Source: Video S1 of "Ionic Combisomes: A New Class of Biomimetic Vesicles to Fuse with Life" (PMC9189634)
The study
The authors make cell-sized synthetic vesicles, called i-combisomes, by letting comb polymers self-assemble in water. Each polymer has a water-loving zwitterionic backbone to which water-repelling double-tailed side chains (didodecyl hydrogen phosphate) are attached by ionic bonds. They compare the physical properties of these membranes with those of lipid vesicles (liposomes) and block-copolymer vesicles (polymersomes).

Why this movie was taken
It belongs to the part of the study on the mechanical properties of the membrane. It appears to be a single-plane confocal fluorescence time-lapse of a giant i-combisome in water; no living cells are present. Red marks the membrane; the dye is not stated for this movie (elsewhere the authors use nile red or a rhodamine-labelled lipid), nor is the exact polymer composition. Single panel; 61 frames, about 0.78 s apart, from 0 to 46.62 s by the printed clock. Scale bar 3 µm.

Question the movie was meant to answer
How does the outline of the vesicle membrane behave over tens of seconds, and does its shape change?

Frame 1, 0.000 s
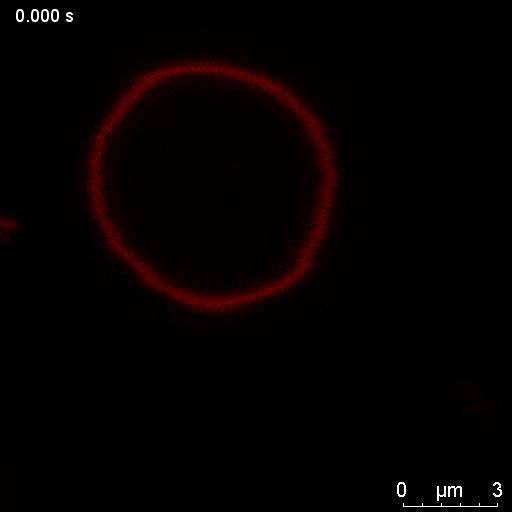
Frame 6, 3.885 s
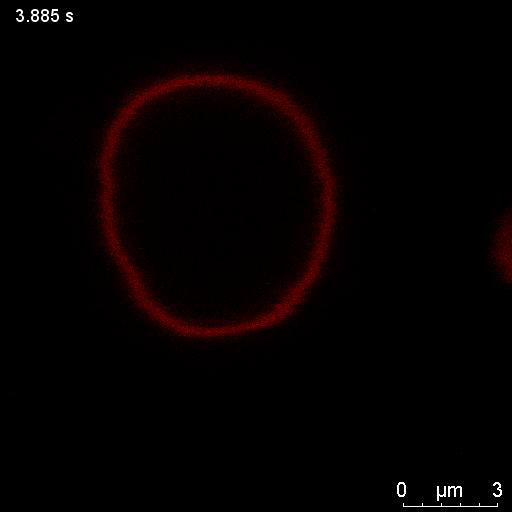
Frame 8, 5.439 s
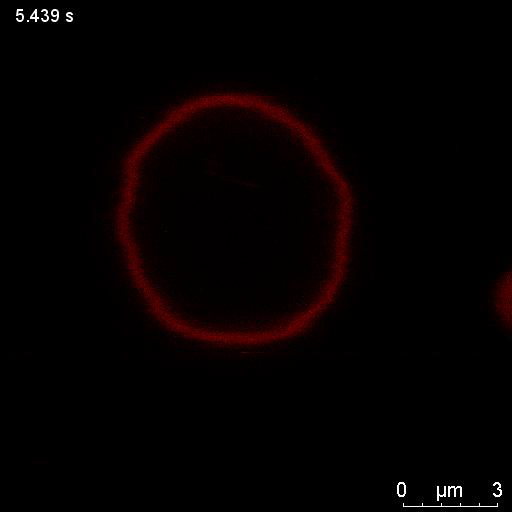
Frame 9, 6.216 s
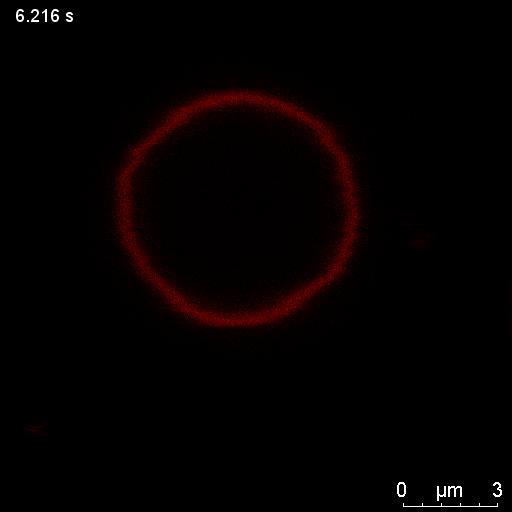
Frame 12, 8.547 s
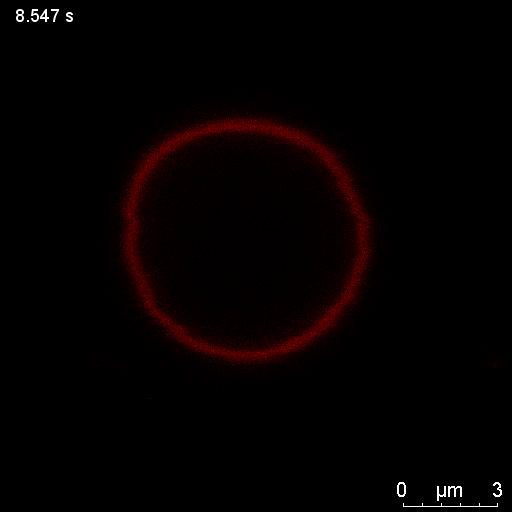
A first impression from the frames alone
Broad shape changes may outlive what water drag alone predicts. Seen: broad changes about the average lose their memory only over about two frames (roughly 0.8-1.5 s), and some flattened flanks survive two or three frames (for example the lower flank opposite the side corner in frames 30-32). Established theory: for a quasi-spherical, tensionless vesicle in water, the l=2 relaxation time is about 0.4*eta*R^3/kappa. With R near 3.7 um and kappa of 20-40 kT this gives roughly 0.1-0.25 s, so frames 0.78 s apart should be almost independent. This is shorter than the 'about a second' allowed in my notes. Inference: the excess memory, if real, could come from extra dissipation inside the comb-polymer membrane (surface viscosity, drag between leaflets or chains, ionic tail exchange), or from near-critical slowing in a slightly deflated vesicle. That would make the membrane lipid-like in stiffness but slower in its dynamics. The record is short and undersampled.

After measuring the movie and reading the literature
Polymer vesicle's oval wobble outlasts water drag
In the one polymer vesicle filmed, the broad oval wobble keeps its memory for about a second, several times longer than drag from water alone would allow for a wobble of that size; the cause (extra friction in the wall, a double wall or something else) is untested.

This rests on one vesicle of one, 61 frames, without a control movie; the cause of what follows is untested.

A floppy vesicle in water should forget an oval distortion quickly: bending pushes it back and water resists. The first reader suspected that this comb-polymer vesicle remembers for longer. I traced its outline in every frame. The oval mode keeps memory: correlation 0.38 after one frame (0.78 s), 0.15 after two, with shuffled data below 0.14. It survives another tracker, edge tracking and removal of the longest excursion, though the first 20 frames alone are borderline. The frames offered as the example (30-32) do not show it, and most finer modes lack it.

The microscope adds a complication. The outline is drawn line by line while the vesicle jiggles, so even a rigid ball would look deformed. Simulation puts this at about 40% of the oval variance, and the movie shows its signature. It is memoryless, so it hides memory and does not create it.

Is the memory too long for water? A softer vesicle fluctuates more and relaxes more slowly in proportion, so the measured amplitude fixes the expected time, about 0.1-0.3 s. In four water-only models with scan and drift included, none of 400 simulated movies each reached 0.38; adding large membrane dissipation does, and improves the overall fit by 14-22 log units. Near-critical slowing, one of the reader's explanations, would need about twice the fluctuation seen. Brownian steps match water within about 15%, so scale, clock and outer viscosity are unlikely causes.

Several measurements go against a tidy story. No model reproduces the lasting vertical elongation or a significant frame-to-frame alternation in the seventh mode. Rendered slowed movies gave 0.26 and 0.15, above water-only ones but below the observation. The viscosity needed conflicts with the paper's lipid-like diffusion.

What supplies the friction is open. A double wall is a serious rival: the ring is about twice as bright as the only other ring in view, although the paper reports almost exclusively unilamellar vesicles. A twentyfold more viscous interior would also fit, without support.

The paper analyses single images for amplitude and calls fluctuations rapid; in what I read it plots no dynamics. The nearest paper opened, on pepticombisomes, does likewise. Membrane dissipation slowing vesicle modes is a known kind of effect. New is only the measurement for this material, in one vesicle: a good lead, not a result.

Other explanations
Double-walled vesicle, about 30%. For: ring about 72 grey levels against about 30-33 for the only other ring-shaped vesicle (1 comparison); fitted kappa about 40 kT against DLPC 26 kT (quoted). Against: that vesicle may be off its equator; the paper says almost exclusively unilamellar, and its AFM and cryo-TEM show single bilayers about 5 nm thick, though in other vesicles. Untested for this vesicle.

Near-critical slowing of a deflated vesicle, about 5%. Softening raises amplitude too. Fixed-area bulk models reach 0.38 only at rms 0.029, about twice that seen.

Viscous interior, about 5%. Tenfold gives p 0.0025, twentyfold p 0.09, so twentyfold cannot be excluded by dynamics alone; nothing supports it.

Raster or drift artefact as the source of memory, about 5%. It is real (about 40% of variance) but memoryless in simulation (-0.04); vesicle steps correlate 0.07. The unexplained n=7 alternation and vertical elongation, aligned with the slow scan axis, leave some room for an unmodelled scan effect.

Slow external flow or passing objects deforming the vesicle, about 10%. Mean drift is 2 px/frame and steps are nearly uncorrelated, but no independent flow measurement was made.

Sampling fluke, about 5%. Survives removal of the excursion, though frames 1-20 alone are borderline.

Interleaflet friction within a single bilayer is part of the main reading; theory expects it mainly at shorter wavelengths (not computed).

The shares left over belong to causes not thought of; they are judgements, not measurements.

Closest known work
Nearest opened: PMC12005736 (pepticombisomes, passages): sister membranes, 'rapid fluctuations', confocal single-frame amplitude against DLPC and polymersomes. Same kind of vesicle and imaging; no relaxation analysis in the passages found.
PMC9189634 (source, passages and figures): same movie, amplitude only.
PMC8975244 (gold nanorods on lipid vesicles, passages): membrane viscosity about 1.2 nPa s m; states that membrane viscosity and leaflet friction add dissipation at short wavelengths. Same mechanism, different material and scale.
PMC12859508 (FlickerPrint, passages): confocal flicker of condensates and vesicles; viscosity left for later because it depends on frame rate.
PMC6023006 (membrane diffusion models, passages): viscosity from diffusion, not shape.
PMC6744421 (plasma-membrane vesicles, passages): rigidity correlated with viscosity, no mode lifetimes found.
From memory, not opened: Milner-Safran theory; Faizi, Dimova and Vlahovska on lipid and polymersome membrane viscosity.
Left as new: a mode-resolved memory, set against an amplitude-tied water prediction, for one ionic comb-polymer vesicle.

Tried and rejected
Drift correction by interpolated velocity (0.36). Stretch correction by radius (Re 0.37-0.43). Edge tracking (0.43). Dropping the excursion (0.31) and five subsets, one of which, frames 1-20, is only borderline. Scan of 0.51 s instead of 0.777 s (same conclusion). Fixed-area and aligned-prolate bulk models. Viscous interior at 10 and 20 times. Focus drift: radius 115.8 against 115.4 px by halves, memoryless. Export smoothing: would give positive memory in every mode, not seen. Not resolved: the vertical elongation (real prolate or pixel aspect), removed as a mean; the n=7 anticorrelation; lag-2 memory of n=3.

